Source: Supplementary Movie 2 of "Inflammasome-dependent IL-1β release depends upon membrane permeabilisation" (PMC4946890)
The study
The authors ask how IL-1β, a proinflammatory cytokine that does not use the ER–Golgi route, leaves macrophages after inflammasome activation, using biochemistry, drugs and live single-cell imaging.

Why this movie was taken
It is one of the time-lapse confocal recordings of immortalised mouse bone marrow-derived macrophages stably expressing pro-IL-1β fused to the fluorescent protein Venus. Cells were primed with LPS (1 µg/ml, 4 h) and treated with ATP (5 mM) to activate the NLRP3 inflammasome; the text implies this movie is an ATP condition, but the exact moment of addition is not given. Four panels show the same field: Venus (green, top left), brightfield (top right), propidium iodide (red, bottom left) and merge (bottom right). Propidium iodide, in the medium, is a nucleic acid stain that cannot cross an intact plasma membrane. The printed clock runs from 0 to 132 min; frame interval not stated. Scale bar 20 µm.

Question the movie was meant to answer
Do the Venus and propidium iodide signals of individual cells change over time, and if so, when in relation to each other?

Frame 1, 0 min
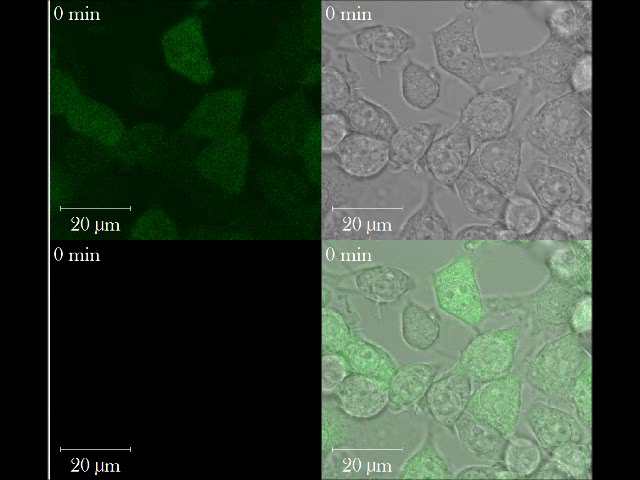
These macrophages hold a cytokine with no signal peptide, so IL-1β is made in the cytosol and cannot leave through the ER and Golgi. In macrophages generally, LPS acts through TLR4 and NF-κB to raise NLRP3 and endogenous pro-IL-1β. Extracellular ATP then opens P2X7 channels, and the resulting potassium loss triggers NLRP3 to assemble with ASC and activate caspase-1. Caspase-1 matures IL-1β and also cleaves gasdermin D, whose pores can lead to lysis. The experiment asks whether a cell loses its IL-1β while its membrane still excludes propidium iodide, or only as that barrier fails. Venus follows the fusion protein but cannot by itself tell precursor from cleaved cytokine.

At the start the cells are intact and holding their cargo. Venus fills the expressing cells diffusely, apparently including the nucleus, with no obvious vesicles or puncta, as expected for a soluble protein. Its level varies widely between neighbours, probably from uneven transgene expression, so each cell must serve as its own baseline. No nucleus has stained with propidium iodide, so membranes still exclude the dye. Most cells are spread, some angular and tapered, with distinct nuclei and no ballooning; a few are rounder, yet also exclude dye. Inflammasome activation, if already under way, has not visibly breached any cell.

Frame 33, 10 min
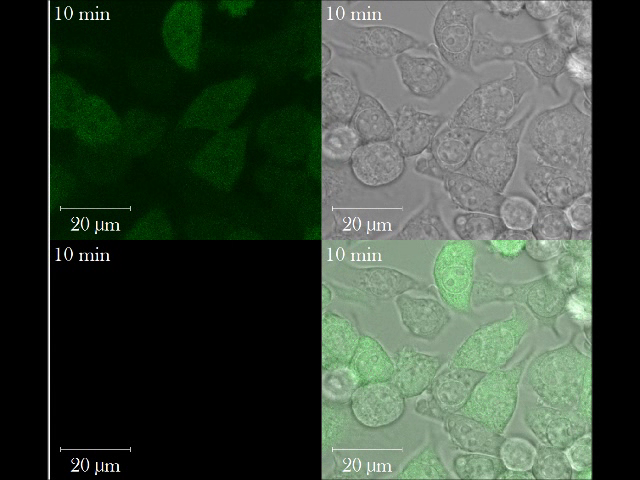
The macrophages remain alive and motile, and none has yet released its IL-1β. Actin-driven remodelling is probably behind the shape changes. A weakly expressing cell pushes a long, ruffle-tipped protrusion toward the brightest cell, and its edge folds and spreads again within minutes. The two central Venus-positive cells taper and pull partly apart. A neighbour of theirs briefly rounds up with vacuole-like bodies, perhaps macropinosomes, then flattens again, so this was reversible activity rather than the start of lysis.

Each tracked expressing cell keeps diffuse Venus near its own starting level, with no puncta or steady loss; small brightness differences accompany changes in shape and focus. Propidium iodide still labels no nucleus, and no cell balloons. If ATP is already present, P2X7 and NLRP3 signalling could be under way unseen, since neither reporter reads potassium loss or caspase-1. Ruffling cannot settle this, because unstimulated macrophages also ruffle. This interval therefore gives a baseline of intact, cargo-retaining cells.

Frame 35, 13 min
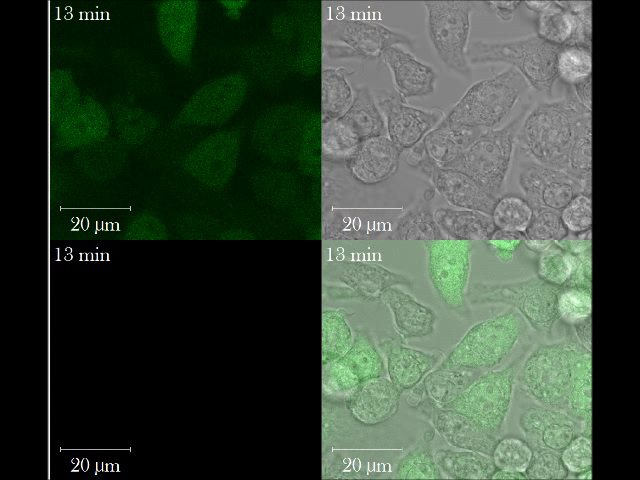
The macrophages still keep both their IL-1β and their membrane barrier across a pause in the recording of about three minutes, when ATP was probably added. Elsewhere in the first 13 min images come about every 36 s, and the whole field also shifts sideways by nearly 2 µm over the pause, as if the dish had been handled; no addition is marked, so this is inference. On either side of it, the weakly expressing cell left of the central pair draws into a more compact body and extends a thin, clear lamella toward them, the non-expressing cell above it elongates and ruffles at its lower edge, and the upper central cell pulls in its pointed tip. Such uneven extension and retraction fits actin-driven motility, whereas lytic swelling would be expected to make a cell balloon and lose surface detail.

Venus stays diffuse in the tracked cells, with no puncta and no clear loss from the brightest cell or the central pair. The brighter cells, spread as well as rounded, look slightly stronger, probably from a small change of focus rather than new protein. No nucleus has taken up propidium iodide. If ATP has just arrived, P2X7 opening and potassium loss could already be under way, but neither reporter reads them, and any caspase-1 activation or small gasdermin D pores remain undetected.

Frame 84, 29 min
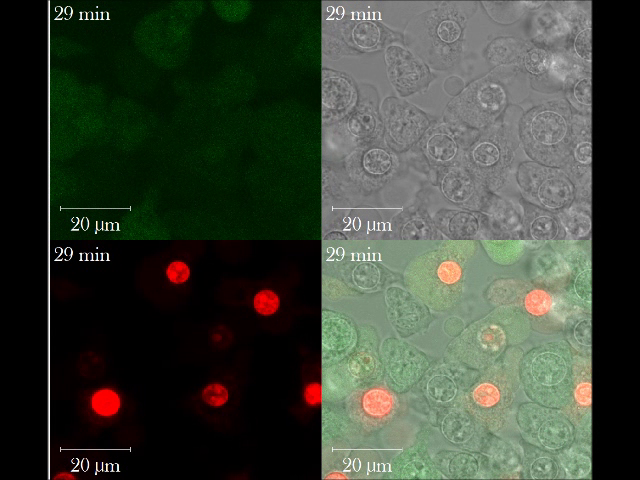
The macrophages stop moving and then begin to lyse, and those expressing IL-1β lose it as their membranes fail. Within about two minutes of the 10–13 min pause, their ceaseless edge movement falls to roughly a third, as expected if ATP reached them then, and nuclei grow rounder and sharper. Through 18 min expressing cells hold diffuse Venus without propidium iodide. Six cells then breach between 19 and 21 min: the lower central cell first, next the brightest cell, a right-edge cell and two neighbours with little Venus, and last the upper central cell, which leaves a clear bleb beside it. The left-hand expressing cell follows at 27–28 min.

In five expressing cells the steep fall in Venus and the first dye appear within about one image (36 s) of each other, and most of the fall is over in about two minutes, slightly longer in the left-hand cell. Dye-excluding neighbours dim only slightly, so bleaching cannot explain this. Dye first spreads as a faint haze through the body, and nuclei fill over many more minutes, so nuclear brightness lags the breach. Which crosses first stays unresolved. Gasdermin D pores are one likely cause; direct P2X7-driven osmotic lysis is another, since in J774 macrophages swelling under 3 mM ATP needs P2X7 but not NLRP3 (PMC6877589).

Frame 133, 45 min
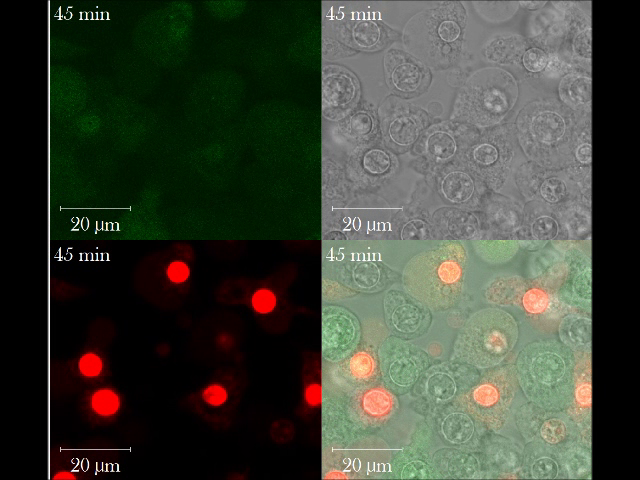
Lysis slows sharply: among the macrophages in focus only one more breaches between 29 and 45 min, while those already open become corpses that bind more dye. The left-hand cell, already low in Venus, shows stained chromatin patches by 31 min and a nearly saturated nucleus by 37 min, as dye keeps entering and binding DNA. A lower-right neighbour is the newcomer. At 36–37 min its body swells and fades and its nucleus sharpens and rounds; dye hazes into the area from about 37–38 min and picks out its chromatin clumps by 40–41 min. Nuclear change and barrier loss thus arrive almost together, as in pyroptosis triggered by other inflammasomes, where nuclear rounding and condensation accompany membrane rupture (PMC6294780). Several neighbours still exclude dye despite rounded nuclei, so rounding alone does not mark a breach.

The upper central cell is becoming a rounded, pale balloon, probably because water enters as its cytoskeletal support weakens. Its nucleus remains only weakly stained more than 20 min after Venus fell, so dye intensity is a poor gauge of cargo loss; altered DNA accessibility is one possible reason. Venus stays low in the tracked lysed cells, with no recovery. The slight Venus-channel brightening over the left nucleus could be residual protein or dye bleed-through.

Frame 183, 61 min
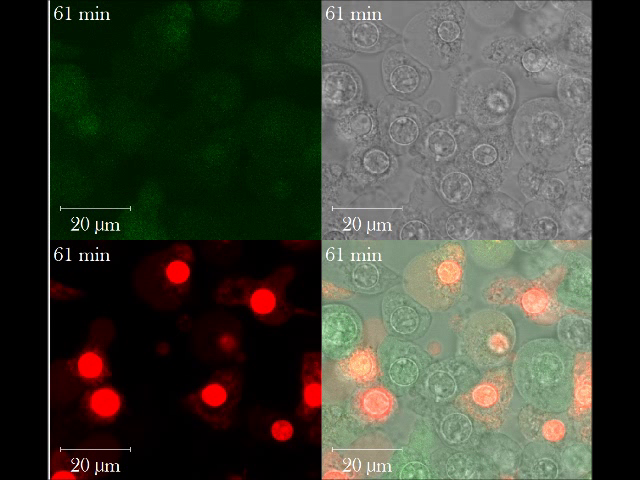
The macrophage corpses keep binding propidium iodide, but no further nucleus clearly joins them, so detectable lysis has slowed in this field. The lower-right neighbour, whose chromatin first stained at about 40 min, fills gradually: its clumps stand out by about 52 min and most of its nucleus is bright by 61 min. The earlier left-hand cell nearly saturated in about 8 min, so dye entry or DNA accessibility probably differs between cells. Lysed cells also gain faint cytoplasmic dye, plausibly bound to RNA.

The upper central cell has drawn its remaining granular cytoplasm into a rounder balloon with a compact, eccentric nucleus, which is still only modestly stained. The large cell to its right swells into a smooth, pale disc while its nucleus excludes detectable dye, suggesting that ion and water imbalance can precede obvious propidium iodide staining. That cell's weak Venus signal does not clearly fall, and Venus in the lysed cells shows no recovery, so this interval adds little about release timing.

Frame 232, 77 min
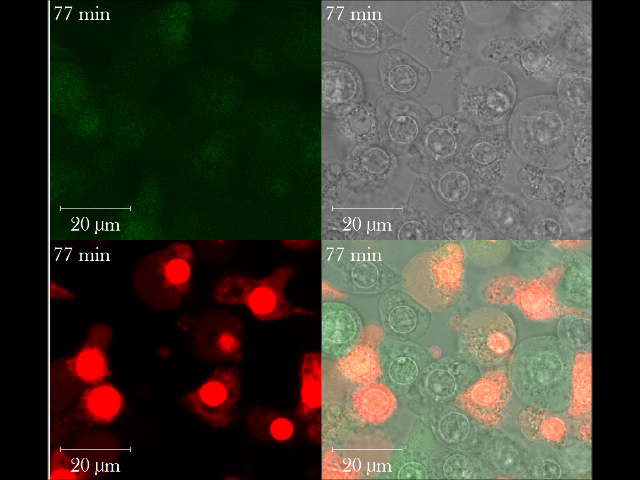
The lysed macrophages persist as anchored, leaky corpses, and propidium iodide now fills in their cytoplasm more than it recruits new cells. No further nucleus clearly stains over these 16 minutes. The lower-right neighbour completes its nuclear staining by about 66 to 68 min, then its cell body begins to show dye. Older corpses gain granular cytoplasmic signal around already saturated nuclei, probably as dye binds RNA. Their retained outlines show that a failed barrier need not mean a disintegrated cell.

The upper central balloon's nucleus catches up: its dye signal nearly doubles and approaches saturation by 77 min, almost an hour after the cell lost its Venus, while its granules spread through the pale body. In several corpses the cytoplasm coarsens and the nuclear rim blurs, perhaps from organelle swelling and chromatin change. The large swollen cell beside it still excludes detectable dye and keeps its weak Venus, so swelling has not committed it to visible lysis for at least 16 minutes. Venus is otherwise flat, so no new release is resolved.

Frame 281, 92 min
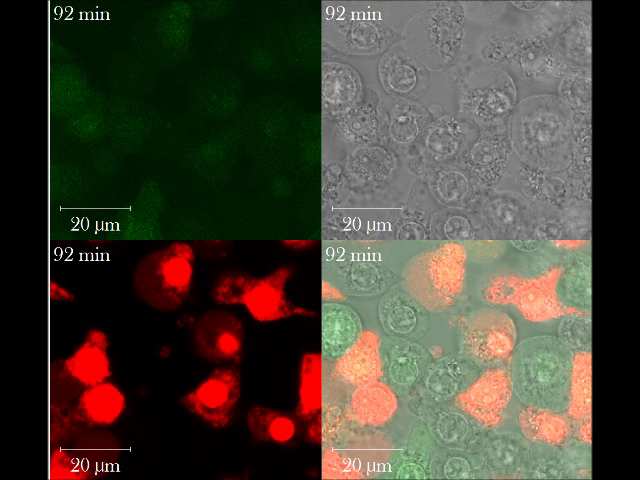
The lysed macrophages go on deteriorating as leaky corpses, but no additional nucleus clearly stains, so the field remains split between breached cells and cells that still exclude propidium iodide. Dye rises gradually in the corpses' granular cytoplasm, most visibly around the left-hand pair and in the triangular central corpse, which fits slow binding to accessible RNA better than a second rupture. Several nuclear rims fade in brightfield, leaving nucleolus-like rings, so internal organisation probably keeps breaking down after the plasma membrane has failed. The upper central balloon's nucleus now saturates, roughly an hour after that cell was breached, so later binding there cannot be read.

Unstained neighbours are changing too: some nuclei lose their crisp round outline, and small lobes appear beside the lower central cell, suggesting remodelling or stress without detectable lysis. The large swollen cell retains weak Venus and excludes dye. Weak Venus-channel patches over the left and top corpses fade slightly, whereas those over the central and lower-right corpses hold level or rise a little as dye accumulates. Some of that faint signal is therefore probably dye bleed-through or autofluorescence rather than retained IL-1β.

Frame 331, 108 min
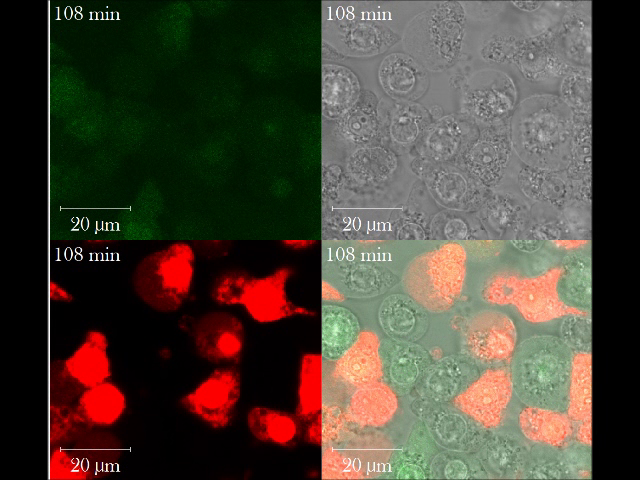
The macrophage corpses keep accumulating propidium iodide outside their nuclei, while no additional nucleus clearly stains. The change is clearest in the lower-right corpse: its nucleus stands out sharply until about 103 min, while dye strengthens beside it, and by 108 min the two begin to merge into a broader bright mass. Dye also builds around the nuclei of the top and triangular corpses and in granular cytoplasm at the lower left. Binding to RNA in the ribosome-rich perinuclear cytoplasm would explain this, but nucleic acid escaping through a failing nuclear envelope could contribute; saturation hides the true nuclear edge.

The upper central balloon's nucleus stays compact and saturated, so only the slow rise in its pale cytoplasm can still be followed. Among dye-excluding neighbours, the cell to its upper left loses its crisp round nuclear outline and becomes more granular, probably from stress or remodelling. The large swollen cell still excludes dye and keeps weak Venus, now after more than 45 minutes of swelling. Residual Venus-channel signal over the central corpses fades slightly, with no new cell-wide release.

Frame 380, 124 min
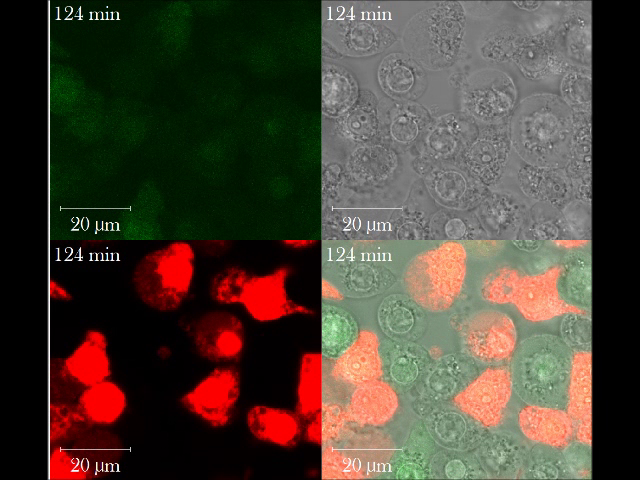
The macrophage corpses are still slowly loading propidium iodide into their cytoplasm, and no further nucleus clearly stains, so detectable lysis has stayed stalled through 124 min. The lower-right corpse changes most. Bright dye spreads steadily from its nucleus across much of the cell body, leaving small dark gaps that may be vacuoles or swollen organelles, while its nuclear outline fades into granular cytoplasm. Dye also fills in the triangular corpse and dots the paler side of the top one. This gradual rise fits continued RNA binding in cells already open, though nucleic acid leaking from failing nuclei remains possible.

Some dye-excluding neighbours, including the cell left of the central group, now show smoother, rounder nuclei. Similar rounding accompanied staining earlier, but its persistence here without dye makes it a poor predictor of imminent lysis. The large swollen cell still holds weak Venus, and the left-edge survivor's signal drifts slightly upward, perhaps because it rounds into a taller body. The faint Venus-channel patch over the lower-right corpse stays nearly level while those over the top and left corpses fade, so residual protein and dye bleed-through cannot be separated. No new cell-wide IL-1β loss is resolved.

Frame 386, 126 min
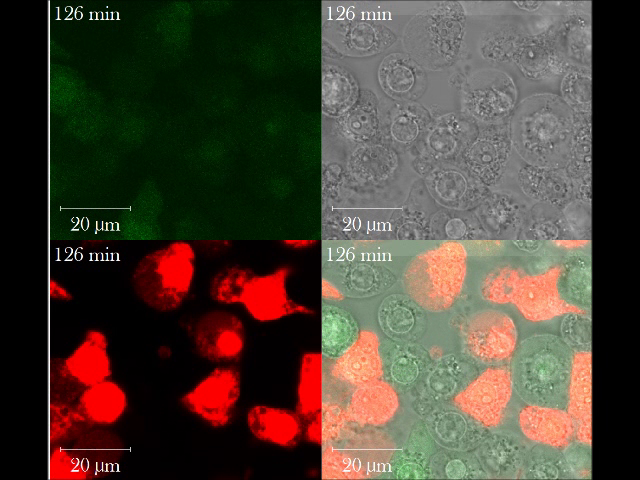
The field did not visibly change over these two minutes: the breached macrophages remain open, dye-loaded corpses, and no further nucleus stains. Their nuclei and much of their cytoplasm already saturate the propidium iodide signal, so any further binding there would be hard to see. The upper central balloon keeps its compact stained nucleus and much dimmer cytoplasm.

The survivors also hold steady. The Venus-positive cell at the left edge keeps its diffuse signal and excludes dye while pressed against a corpse, and the cell left of the central group keeps its smooth, round nucleus without staining. Contact with a lysed neighbour is therefore not enough to breach a cell here within this time, which fits a threshold set largely inside each cell, perhaps by differences in P2X7, NLRP3 or gasdermin D activity that these reporters cannot read. The large swollen cell likewise keeps weak Venus and its barrier, so retained cargo and dye exclusion still go together.

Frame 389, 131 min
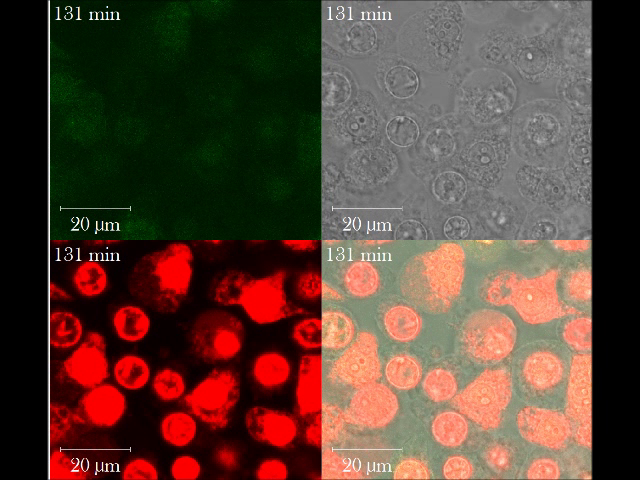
The surviving macrophages all lose their membrane barrier almost together. At 130 min, propidium iodide faintly marks the nuclear rims and chromatin clumps of most survivors; by 131 min essentially every in-focus nucleus is bright. Even the large swollen cell, intact for over an hour, goes from faint to nearly saturated in about 36 seconds. The left-edge Venus cell, still almost sealed at 130 min, is breached by 131.

Such synchrony is unlike the earlier staggered lysis, when nuclei took many minutes to fill. It follows a pause in the recording between 126 and 130 min, with a small shift of the field, and faint dye signal now appears even between cells. Cell bodies also fade in brightfield while nuclei stay sharply outlined, as if membranes were dissolving. A permeabilising agent such as detergent was therefore probably added during the pause as an endpoint control, although none is marked; pyroptosis reaching every cell at once seems less likely.

The swollen cell and others still hold weak Venus when dye first appears, then lose most of it within one image, as expected for soluble cargo. Their earlier dye exclusion therefore reflected intact membranes rather than unstainable DNA.

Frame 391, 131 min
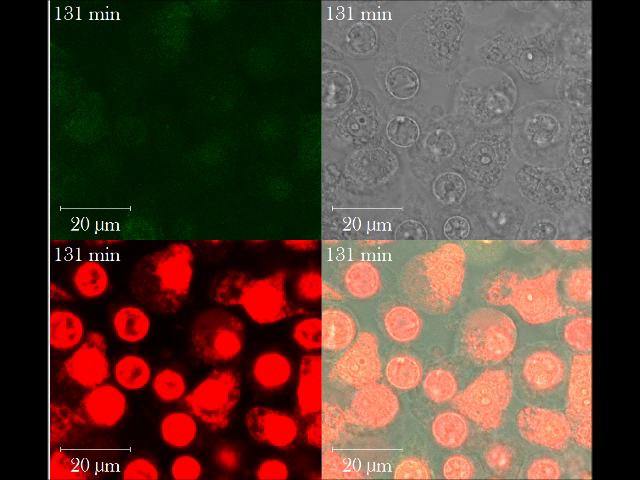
The newly breached macrophages are now filling their nuclei with propidium iodide. Within a minute at most, the left-edge nucleus goes from a bright rim with large dark gaps to nearly solid, and the gaps shrink in the nuclei left of and below the centre. Stain first marked the rim and clumps, which fits dense peripheral heterochromatin and the chromocentres of mouse nuclei. DNA-poor regions appear to fill last, although saturation exaggerates how evenly they fill.

These nuclei stay round and sharply bounded, with almost no dye in the faded cytoplasm around them, whereas the older corpses keep their granular cytoplasmic stain. Cytoplasmic RNA may have washed out with the soluble contents, or may simply not have had time to label. Rapid, shared filling still favours an added permeabilising agent over slow pyroptotic leakage. Only faint Venus remains and no cell shows a new abrupt loss, so most soluble cargo had already left before the nuclei saturated.

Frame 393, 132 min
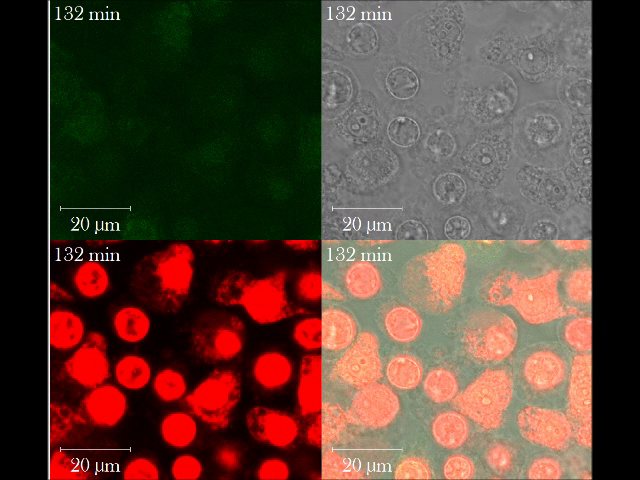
The older corpses now seem to be losing what membrane they had left, while the newly breached nuclei approach full staining. The upper central balloon kept a mostly rounded outline for over an hour. Its margin now blurs, and propidium iodide in its pale cytoplasm dims by about a quarter within a minute while its compact nucleus stays bright. The pale side of the top corpse also fades. Contents spilling from a dissolving envelope would explain both, again favouring a detergent-like addition, though a focus shift could contribute. Leaky corpses had therefore probably kept some physical envelope after losing their barrier.

In the late-breached nuclei the dark gaps shrink only slightly, so dye binding is slowing. Venus is low everywhere with no new abrupt loss; the faint remainder over corpses may be partly dye bleed-through. Across the movie, five expressing cells began their steep Venus loss within about one 36 s image of the first propidium iodide, while dye-excluding cells showed no clear cell-wide loss. This links bulk IL-1β release to membrane permeabilisation, but cannot exclude small earlier leakage.

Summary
Pro-IL-1β has no signal peptide, so these macrophages hold it in the cytosol. Extracellular ATP is known to act through P2X7 and potassium loss on NLRP3 and caspase-1, which cleaves both IL-1β and gasdermin D. The movie shows only cargo, shape and membrane barrier.

For the first 10 min the cells moved constantly, kept diffuse Venus and excluded propidium iodide. After a pause in the recording between 10 and 13 min, when ATP was probably added, their movement fell to about a third within two minutes and nuclei rounded. Six cells breached between 19 and 21 min, a left-hand cell at 27–28 min, and a last in-focus cell at about 37–40 min; the expressing cells among the first seven lost about half to most of their Venus as dye entered. For the next 85 minutes or so corpses stayed anchored and accumulated cytoplasmic dye, while survivors excluded it, some keeping Venus. After a second pause, at 130–131 min, essentially all remaining cells in focus were breached together and their Venus fell, probably through an unmarked permeabilising endpoint addition. By 132 min some older corpses were also losing cytoplasmic dye.

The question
Yes, both signals change, and they do so together. In five expressing cells (lower central, brightest, right edge, upper central, left-hand) the steep Venus fall and the first dye appear within about one image, roughly 36 s, of each other. Most of the Venus fall is over in about two minutes, slightly longer in the left-hand cell, whereas nuclei take many minutes to fill. Dye-excluding expressing cells dim only slightly over the same period. At 126 min the left-edge cell still holds Venus and excludes dye; by 132 min it has lost most Venus and is stained, although this late breach was probably imposed.

The answer is partial. The coupling is clear, but 36 s sampling, few bright cells and the detection limit for faint dye hide which crosses first. Bleaching, focus, dye bleed-through and weak Venus could mask small earlier leakage, and Venus does not distinguish precursor from mature IL-1β. Nor does the movie show whether gasdermin D or direct P2X7-driven osmotic lysis opened the cells.

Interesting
Lysis stalled after about 40 min, leaving many survivors for some 85 minutes. Low P2X7, NLRP3 or gasdermin D activity, membrane repair, or breakdown of ATP could explain this. I am confident of the split, not its cause. ASC-speck and caspase-1 reporters, with a second ATP dose, would test it.

One large cell stayed swollen for over an hour while excluding dye and keeping weak Venus, and some neighbours kept round nuclei without staining. Swelling may reflect ion imbalance short of lysis; in J774 macrophages, swelling under 3 mM ATP needs P2X7 but not NLRP3 (PMC6877589). The observation is firm; the mechanism is a guess. Potassium and calcium imaging, glycine, or P2X7 and gasdermin D inhibition could separate these steps.

The upper central cell emptied of Venus by about 22 min, yet its compact nucleus took roughly an hour to saturate with dye, unlike the near-minute filling at the end. Limited dye entry or altered chromatin could explain this. I am fairly sure of the mismatch. Pairing propidium iodide with a second impermeant DNA dye, sized dextrans and a chromatin reporter would distinguish them.

